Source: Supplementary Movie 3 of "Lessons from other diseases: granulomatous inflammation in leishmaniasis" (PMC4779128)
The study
The authors review how granulomas form in the liver in visceral leishmaniasis, and use intravital 2-photon imaging of living mice to follow the parasite Leishmania donovani and host cells in the liver sinusoids.

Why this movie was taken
It shows the liver immediately after intravenous injection of tdTomato-expressing metacyclic promastigotes; other movies use amastigotes. The mouse is an (mT/mG x LysMcre) F1 reporter: LysM-Cre-expressing myeloid cells are green (the legend names Kupffer cells; neutrophils can also be green in this cross) and the liver sinusoids are red. Small cyan and blue signals are also present; the paper does not explain these colours, so whether cyan marks the parasites is unsure. Single panel, extended-focus view of a time-lapse. The printed clock runs from 0 to 13 min 27.7 s, with roughly 13 s between distinct frames (estimated). One grid unit is 7.19 µm.

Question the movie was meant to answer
In the first minutes after injection, how do the green cells in the sinusoids behave, and what contact, if any, do they have with the promastigotes?

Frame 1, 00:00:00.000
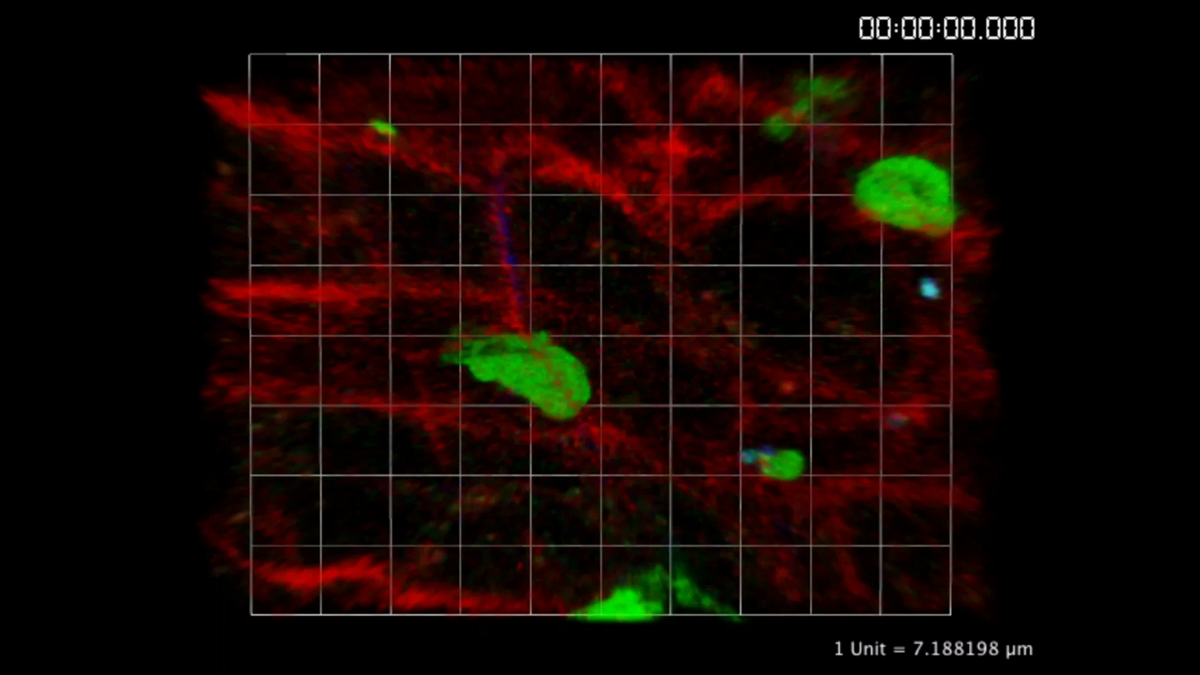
This is living liver, where blood filters slowly through sinusoids, narrow channels lined by fenestrated endothelium between plates of hepatocytes. The endothelium's membrane-tomato reporter outlines these channels as branching bands. The broad dark areas with faint granular autofluorescence are probably hepatocytes, whereas the clear lane around the central cell, with a band on each side, is probably sinusoid lumen. Kupffer cells, the resident macrophages, normally sit anchored in the channels and strip particles from passing blood. Neutrophils patrol the same space and can also carry the LysM-Cre reporter. *Leishmania donovani* promastigotes have just entered the bloodstream, so the experiment asks which of these phagocytes meets them first, and whether by waiting or by moving.

At time zero the LysM-Cre-positive cells are spread out along the sinusoids. One is elongated, about 15 µm long with a ragged end, and another is a compact oval of about 10 µm; size and shape suggest Kupffer cells but do not exclude neutrophils. A third is cut off by the edge of the imaged volume. A much smaller reporter-positive body, 4–5 µm across, may be a fragment or part of a cell, and it has unidentified spots beside it. A similar spot about 2 µm wide lies free below the oval cell. These spots emit mainly outside the tomato channel, although the parasites carry tdTomato, so autofluorescent material, such as the vitamin A droplets of stellate cells (PMC2409438), fits at least as well as parasites. Apparent contact may also be overlap in this projected view, so neither capture nor motility can be judged yet.

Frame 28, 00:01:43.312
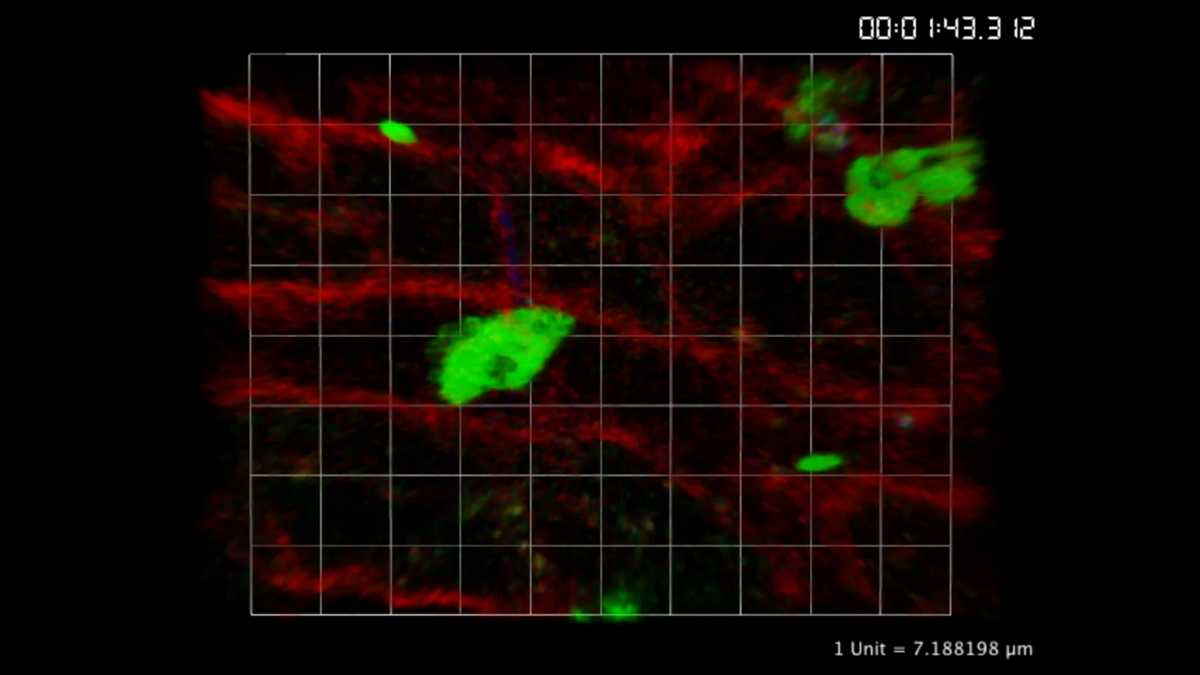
The LysM-Cre-positive cells are actively remodelling, probably by actin-driven protrusion, while holding their places in the sinusoids. The central cell pushes out a thin process several micrometres long by 13 s, withdraws it and rounds up by 26 s, then spreads again along the opposite diagonal, while its body shifts only about 3 µm. This looks like probing while attached rather than directed migration. Such reshaping does not settle identity: Kupffer cells also wave highly motile protrusions from a static body (PMC9525399), although reshaping of the whole cell would suit a neutrophil or monocyte at least as well. Its dark centre, 2–3 µm wide, may be nucleus or a vacuole; nothing visible entered it.

The oval cell opens into two lobes joined by thin strands, through either its own protrusion or a second cell beside it. The free spot below it dims after 26 s but keeps reappearing within about 0.5 µm of the same place until 1:30, so it is fixed in the tissue rather than drifting in blood, and no cell touches it. The spots beside the small body also hold their place, flickering, until 1:30. By 1:43 they are barely visible and the body, now a spindle, has edged 2–3 µm away from them, which argues against uptake.

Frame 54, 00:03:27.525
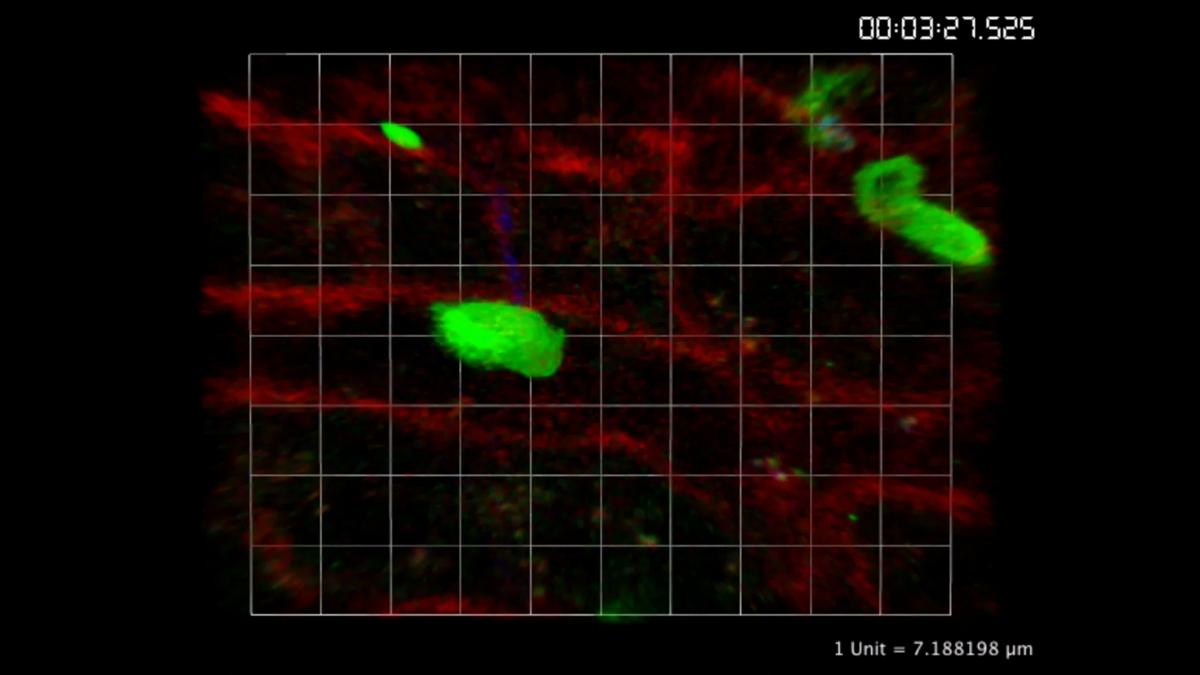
The LysM-Cre-positive cells keep reshaping in place, apparently sampling the vessel rather than crawling along it. The central cell's dark hollow closes by 1:56. The cell then rounds up, swings onto the opposite diagonal by 2:48, and flattens along the other wall, ending only about 2 µm from its start, still between the two endothelial bands of its lane.

The two-lobed cell grows a lower arm while its upper arm thins and retracts, leaving a ring joined to a rod. That continuity favours one cell choosing between protrusions, probably by amoeboid actin remodelling.

One small reporter-positive body stays on the endothelium. The one that had sat beside the spots slips about 8 µm by 1:56, pauses, and is gone from there by 2:22, probably carried by blood; at 2:22 a similar body lies briefly beside the spots again, and another shows for one scan in the central cell's lane. The spot cluster reappears by 1:56 exactly where the small body left it, so that body did not take it up. Spots also recur at fixed sites beside the upper, partly imaged cell, below the two-lobed cell, and on endothelium. Nothing swims or drifts among them, which fits arrested parasites or, more simply, autofluorescent material held in the tissue. No capture is evident.

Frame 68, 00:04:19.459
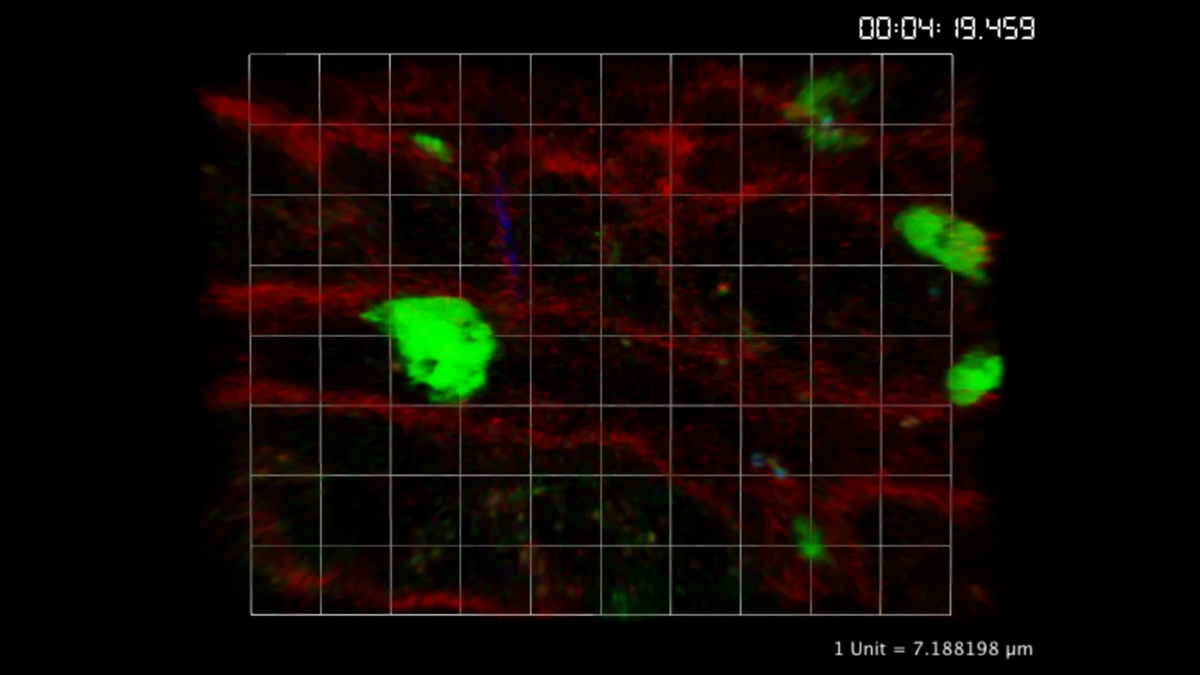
The central LysM-Cre-positive cell has begun to translocate along the sinusoid, correcting my view that it only reshapes in place. It draws in its trailing lobe by 3:40 and rounds up, almost stationary, until 4:06. It then sends a pointed process along one wall while its rear pulls forward about 3 µm and its body spreads nearly to the opposite wall. A net shift of about 6 µm in 52 s, in steps of front extension and rear retraction, suggests amoeboid crawling driven by actin and myosin. This suits a neutrophil better than an anchored Kupffer cell, but does not settle identity. New dark gaps may be vacuoles or folds between protrusions.

The ring-and-rod cell retracts its upper arm into one short body, supporting a single cell. Another reporter-positive cell enters the volume below it. One small body creeps 3–4 µm along endothelium; another arrives, slips about 5 µm and lodges.

The unidentified spot cluster stays put and the crawling cell heads away from it, so nothing shows pursuit or capture.

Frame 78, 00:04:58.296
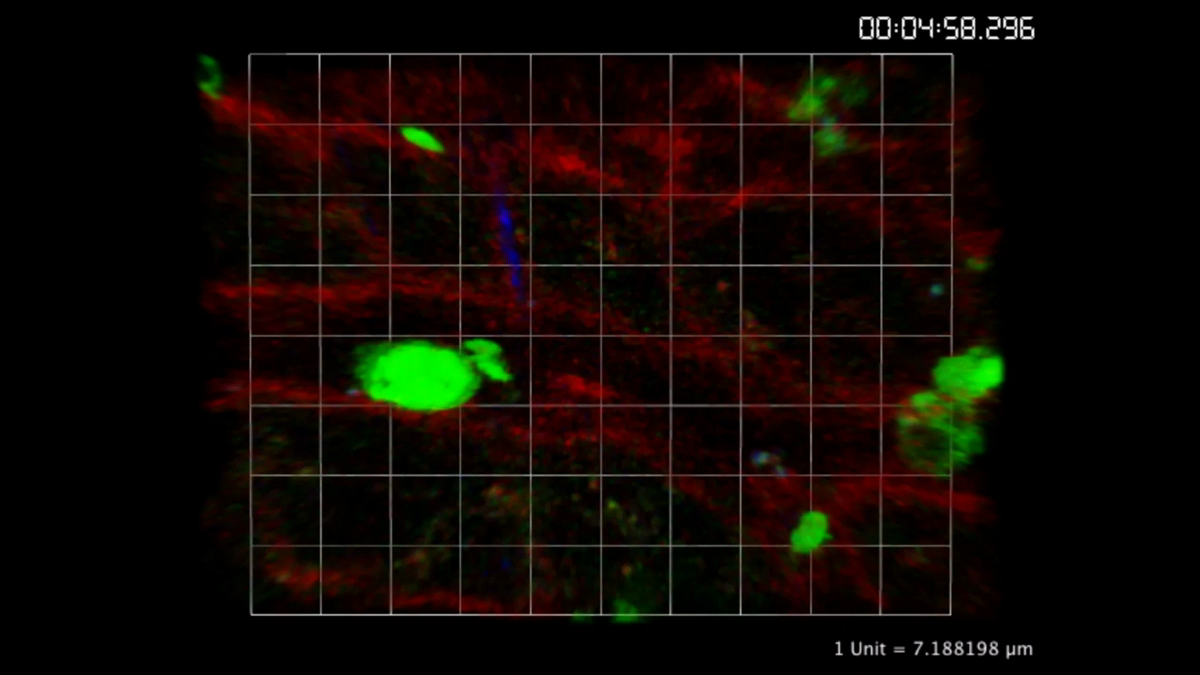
The central LysM-Cre-positive cell turns from one sinusoid wall to the other instead of continuing its crawl. It withdraws its pointed process by 4:32, fans a ragged front toward the opposite wall by 4:45, then flattens along that wall as a 12 µm oval. A small lobe remains on its far side, perhaps a trailing process or fresh protrusion. The body ends only about 3–4 µm away, so my "begun to translocate" overstated a short step between bouts of probing; actin repolarization probably drives this.

The former ring-and-rod cell shrinks to a trace as it leaves the volume. The lower newcomer extends a dimmer, hollow lobe, or a second cell slides beneath it. That lobe reaches an unidentified spot by 4:45 and covers its position by 4:58, when the spot is hard to distinguish. This is the closest candidate for contact so far, but the spot has stayed within about 1.5 µm of this site since time zero, so the cell came to a fixed object and masking in projection could mimic uptake. At 4:58 the central cell's edge also meets a spot that has flickered on that stretch of endothelium since about 1:30, while the free cluster remains unapproached.

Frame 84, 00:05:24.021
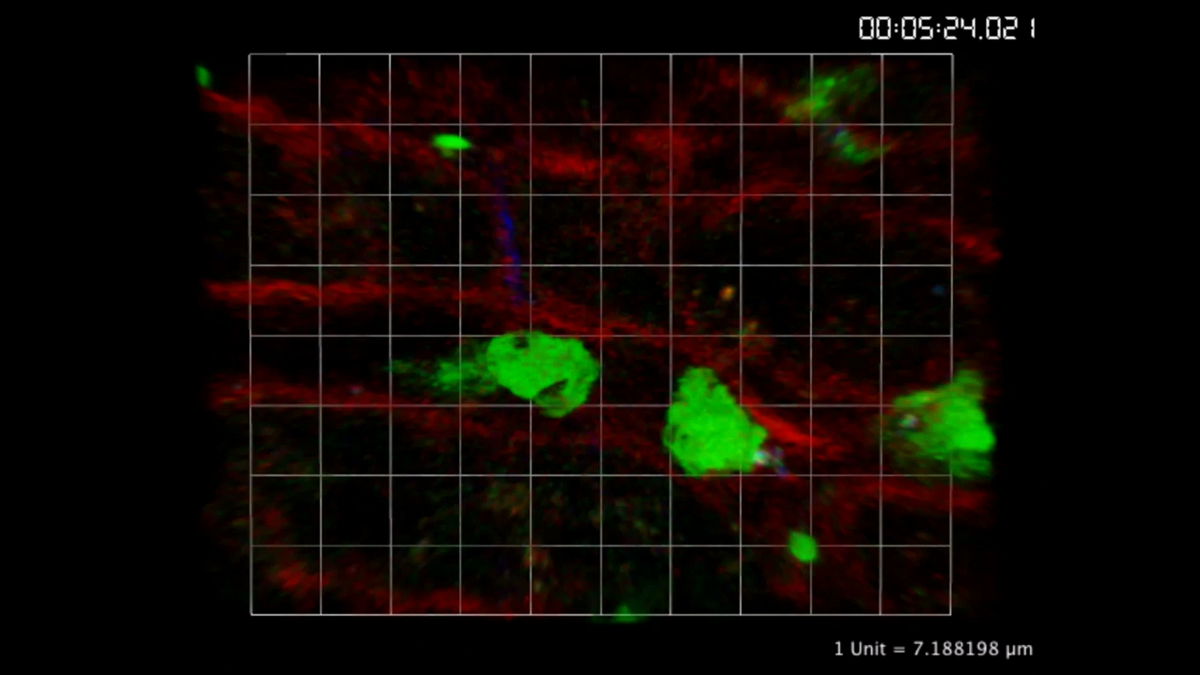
The LysM-Cre-positive cells switch from probing to rapid displacement, and one now abuts the long-stationary spot cluster. The central cell merges its side lobe into a pointed front by 5:11. By 5:24 a cell with folds or hollows lies about 10 µm further along the lane, trailing a dim process across the old position and leaving the endothelial spot behind. If it is the same cell, its speed is about 45 µm/min, faster than neutrophils usually crawl, so it has probably loosened its adhesion and slid with the flow, its rear still tethered.

A second cell, 10–12 µm across and absent at 5:11, appears against the cluster. It was probably delivered by blood or rose from another depth; with a 13 s gap, the two cells' identities could also be swapped. The cluster has not moved since time zero, so the cell came to it. Along this cell's leading side lies a bright tomato-positive streak about 10 µm long and roughly 2 µm wide that was absent 13 s earlier. Its size and reporter fit a promastigote, making it the best parasite candidate so far, but the vessel wall beside both cells also brightens, so endothelium stretched by the arriving cells is an equal possibility.

The edge cell consolidates, and a spot reappears within its outline at its original site, so it has not been carried anywhere.

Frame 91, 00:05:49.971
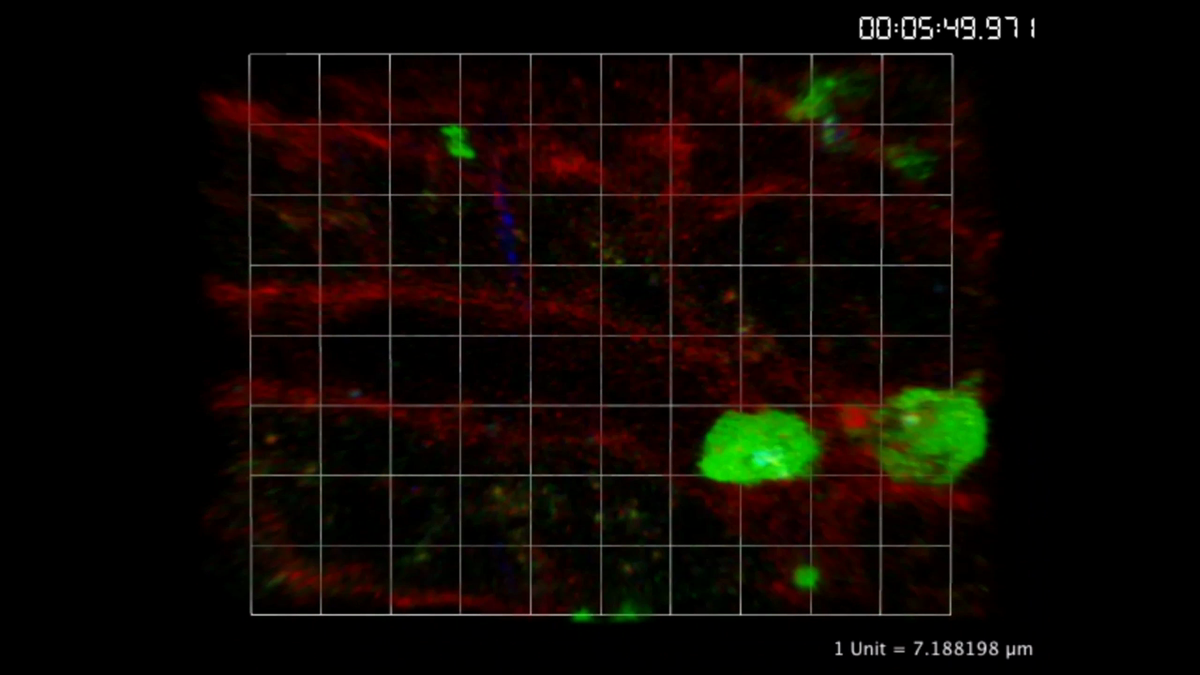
A LysM-Cre-positive cell has now spread over the stationary spot cluster. The cell advances about 2–3 µm by 5:37, its pointed front covering the cluster's position. By 5:50 it is a broad oval about 12 µm wide, with the spots inside its outline where they lay before. Actin-driven engulfment would fit, but so would crawling above or below them; uptake would be better supported if the spots later travelled with the cell.

The upstream cell has vanished by 5:37, leaving the lane empty. My "second cell" may therefore have been one fast-moving cell captured twice during a single depth scan, although flow could also have removed a separate cell.

The edge cell rounds up, its spot still within its outline and still at its original site. The tomato-positive streak is gone by 5:37, and between the two phagocytes a compact tomato-positive body about 2–3 µm wide now lies roughly 6 µm beyond where it was, shifting up to 2 µm by 5:50. It could be the same promastigote seen end-on or coiled, a different one, or host membrane; its match with the parasites' own fluorophore makes it a better parasite candidate than the spot cluster.

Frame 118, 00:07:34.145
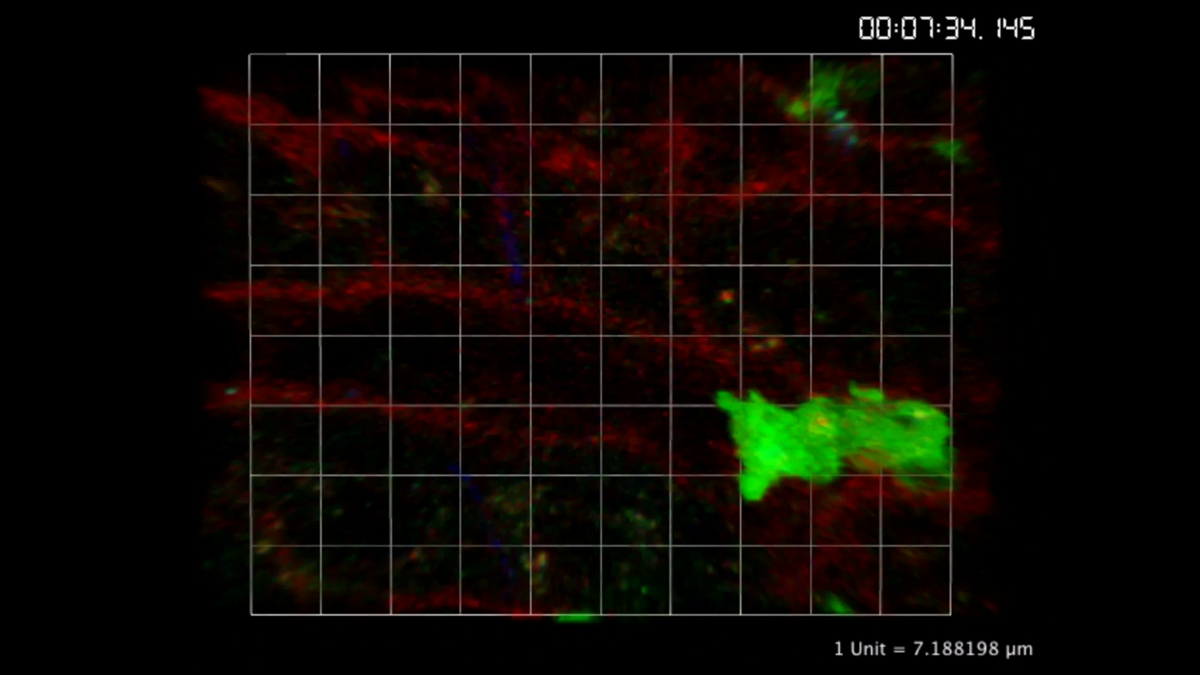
The two LysM-Cre-positive cells have joined into a sustained contact that now bridges about 20 µm of the sinusoid. By 6:15 the inner cell pushes a broad arm toward the edge cell. By 6:42 they touch, and the contact lasts until 7:34 as it thickens. Their differing reporter brightness argues for apposed or overlapping cells, not fusion. The inner cell's far side stretches into two pointed corners, probably adhesions or actin-driven protrusions holding it while its body moves toward its neighbour.

The tomato-positive body stays put in the gap until 6:28, then the arm covers it at 6:42. It is indistinct at 7:08, and by 7:34 a matching spot lies about 4 µm closer to the inner cell's body. Movement that starts only once the arm arrives suggests the cell has attached to or engulfed it, though the brief loss means it could be another spot. A second tomato-positive spot, below the bridge from 6:28, does not move. The unidentified cluster flickers but reappears at 7:08 with both its parts where they lay before, beneath a cell that has changed shape around them; this argues against uptake of the cluster.

A small reporter-positive body slips about 15 µm along the upper endothelium by 6:42, in near-even steps of about 5 µm per scan, then disappears, probably helped by flow.

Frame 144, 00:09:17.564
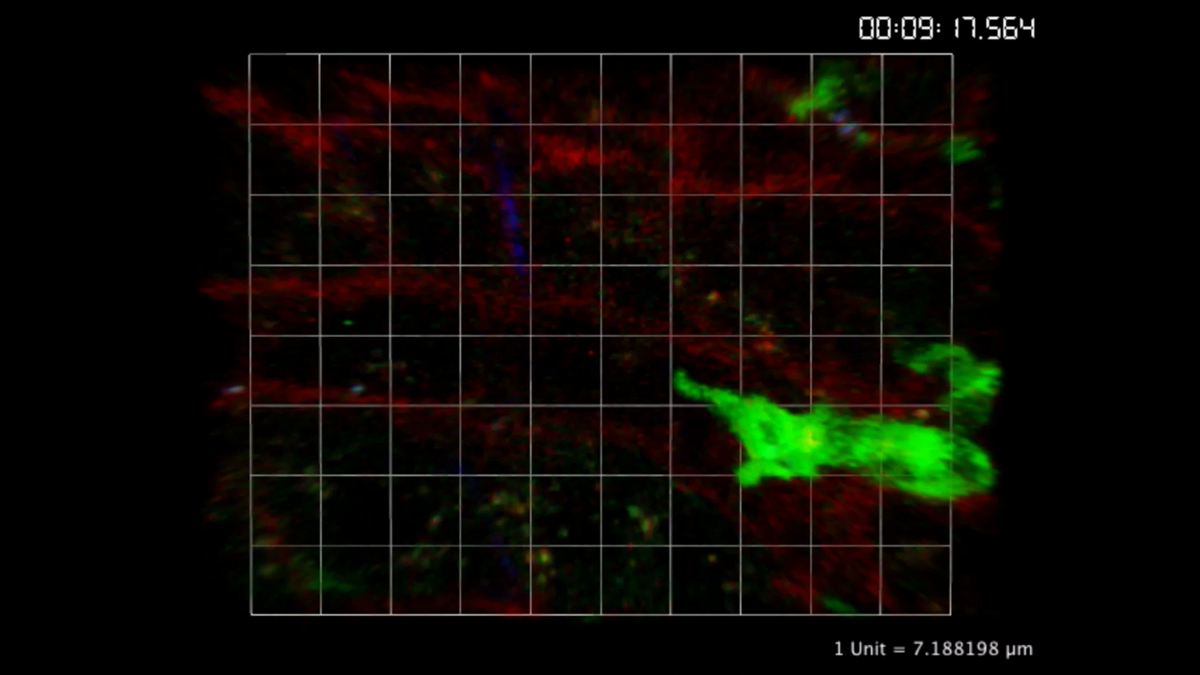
The two LysM-Cre-positive cells partly part and then rejoin, so the contact I called sustained is better read as dynamic touching between separate cells. A cleft opens at 7:47, only thin links remain at 8:26–8:39, and a broad bridge returns by 9:17. The inner cell then sends a process about 7 µm long away from its neighbour. It lengthens while the body stays put, so it is probably an actin-driven protrusion rather than a trailing tether. The edge cell meanwhile stretches in the opposite direction and uncovers the fixed spot it had lain over: by 9:05 that spot is outside its outline, within about 2 µm of its starting place. This candidate contact therefore ended without capture.

A third reporter-positive cell enters the volume from 8:00 and curls toward the edge cell without clear contact. This could be recruitment or chance passage.

The tomato-positive spot stays with the inner cell as the neighbours separate, moving about 2–3 µm further inward. Remaining with one cell through the separation strengthens attachment or uptake, but does not show which. The upper cell keeps its unidentified spots alongside, apparently without engulfing them.

